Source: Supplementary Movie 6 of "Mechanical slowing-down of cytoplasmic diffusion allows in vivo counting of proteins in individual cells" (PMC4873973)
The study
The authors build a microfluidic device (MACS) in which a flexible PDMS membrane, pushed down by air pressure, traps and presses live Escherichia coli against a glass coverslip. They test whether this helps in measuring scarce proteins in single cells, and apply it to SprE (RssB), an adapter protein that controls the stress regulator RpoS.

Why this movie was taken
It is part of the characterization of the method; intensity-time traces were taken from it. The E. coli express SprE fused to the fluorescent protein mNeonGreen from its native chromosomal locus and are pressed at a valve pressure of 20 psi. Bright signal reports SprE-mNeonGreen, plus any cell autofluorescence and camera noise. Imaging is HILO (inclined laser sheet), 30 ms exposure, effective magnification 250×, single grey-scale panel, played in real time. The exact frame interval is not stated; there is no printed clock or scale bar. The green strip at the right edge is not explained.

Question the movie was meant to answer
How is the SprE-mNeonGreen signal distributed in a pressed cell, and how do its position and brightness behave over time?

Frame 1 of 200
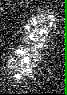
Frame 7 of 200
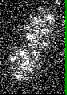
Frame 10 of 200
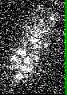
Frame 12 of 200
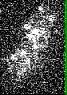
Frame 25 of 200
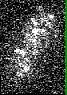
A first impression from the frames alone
SprE-mNeonGreen spots return to fixed places for most of the movie, stiller than pressing alone may explain. Seen: most spots do not wander. Several positions light again tens of frames apart, such as the two inner sites in the half with the side spots (frames 63, 109, 131, 143) and an inner site in the other half (frames 73, 126, 148, 177). My earlier count found about 40% of spots matched in place ten frames later, against 3% by chance; in the companion pressed-cell mEos2 movie it was 11% against 7%. Established: compression slows cytoplasmic diffusion in E. coli, so immobility alone is not binding. Inference: SprE may spend long periods on something large, such as a ClpXP assembly or another structure that hardly moves. Different blinking and unknown frame intervals limit the comparison.

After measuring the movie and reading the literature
Pressed SprE spots stay frozen in place
In one squeezed bacterium, spots of tagged SprE stay at fixed points until most go dark, as the authors themselves report, and the movie cannot show that SprE is attached to anything.

What could not be tested comes first: no free mNeonGreen cell and no second SprE cell was filmed under equal pressing, so this movie cannot separate pressing from binding. Everything below is one SprE cell.

SprE (RssB) hands the stress regulator RpoS to the ClpXP protease. The reader saw its spots return to the same places and asked whether SprE is held by something large.

The fixed places are real. Frames are distinct and drift is negligible. Twenty places chosen from frames 1-50, covering 23% of the cell, hold 349 of 390 detections in frames 51-100. That share falls to 52% by the end; the remainder lies mostly on other fixed sites, with only 9-13 detections per 50 frames elsewhere in the cell. The image cross-correlation does not widen over 80 frames, whereas simulated molecules at 0.01 um2/s or faster spread.

Stillness is not perfect in every site. Only 4 of 28 sites scatter 0.3 px or less, 9 exceed 0.9 px, and the pooled median squared shift rises with time. Neighbouring spots account for some of this; slow creep remains possible.

'Return' is partly real. Seven of twenty early sites relight after at least ten dark frames, against about two expected from noise. mNeonGreen is known to switch on and off, so a blinking stationary molecule is enough; refilling was not tested. Of 33 traces, 7 are plain single steps and 26 end dark.

Pressed mEos2 in one other cell hops and meets earlier sites at chance, 74 of 454. The pressed mKate2 cell exchanges at about 0.30 um2/s if frames are 33 ms apart, matching the paper's 0.3 +/- 0.3. So SprE here is stiller than free proteins at the same nominal pressure.

That is not evidence of binding. SprE-mNeonGreen is diffuse on agar (Fig. 2c). Pressing varies across the valve and with cell isolation, counting chips were stiffened, and the authors call full immobilization 'occasional', so this cell may simply have been pressed hard. A larger complex caught in a glassy cytoplasm stays possible, about 10-12%.

The core finding is in the paper: the caption says 'complete mechanical immobilization', and Fig. 2f plots three fixed traces whose drops I recover at the same frames. The nearest outside paper, PMC6200837, shows compression slowing particles in E. coli.

Verdict: observation confirmed, already reported, binding not supported.

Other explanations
1. SprE in a larger complex that a glassy pressed cytoplasm stops selectively: about 12%. For: stiller than mEos2 and mKate2 at nominal 20 psi; particles of up to 200 nm radius move at D_app 0.0016 at 10 psi. Against: no matched control, one cell; diffuse when unpressed (Fig. 2c).
2. A standing immobile anchor: about 3%. Against: diffuse on agar; sites scattered through the cell.
3. Fixed sites refilled by other SprE molecules: about 3%. For: 7 of 20 relight against about 2 expected falsely, and one site, (30,74), brightens late. Against: 26 of 33 sites end dark; few detections elsewhere. The movie cannot tell refilling from blinking.
4. Autofluorescence or camera-fixed spots: about 2%. Against: about 0.3 spots per untagged cell against 8.3; correlation outside the cell only about 0.03.
mEos2 and mNeonGreen photophysics differ, but blinking in place would not widen the mEos2 correlation.

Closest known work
Nearest: PMC4873973 (source, opened): same movie, fixed spots and traces, explained by pressing. Left over: only the measured contrast with mEos2 (1 cell each) and the relighting count.
PMC6200837 (passages opened): compressed E. coli, particle D_app 0.0092 to 0.0016 at 10 psi; same slowing, not SprE.
PMC6031688 (passages opened): mNeonGreen switches on and off in bacteria (B. subtilis DivIVA); likely reason for relighting.
PMC4428439, PMC7226468, PMC10957080 (not opened, search openings only): RssB, anti-adaptors and ClpXP biochemistry. Searches returned no other SprE/RssB imaging paper.

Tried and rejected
Codec carry-over, repeated frames and drift: not the cause. Earlier wording that most traces are continuous with one drop: withdrawn, 7 of 33. Earlier stress on 15-19 nm scatter: narrowed, 4 of 28 sites. First mEos2 early-site test failed at threshold; redone. mEos2 correlation outside the cell is high (0.28), cause not tested (a bright object sits at the frame edge), so unused. Diffuse signal away from sites falls from 59 to 21 above background: autofluorescence, out-of-focus light or a mobile SprE pool, not separable, so arrest is claimed only for detected spots.

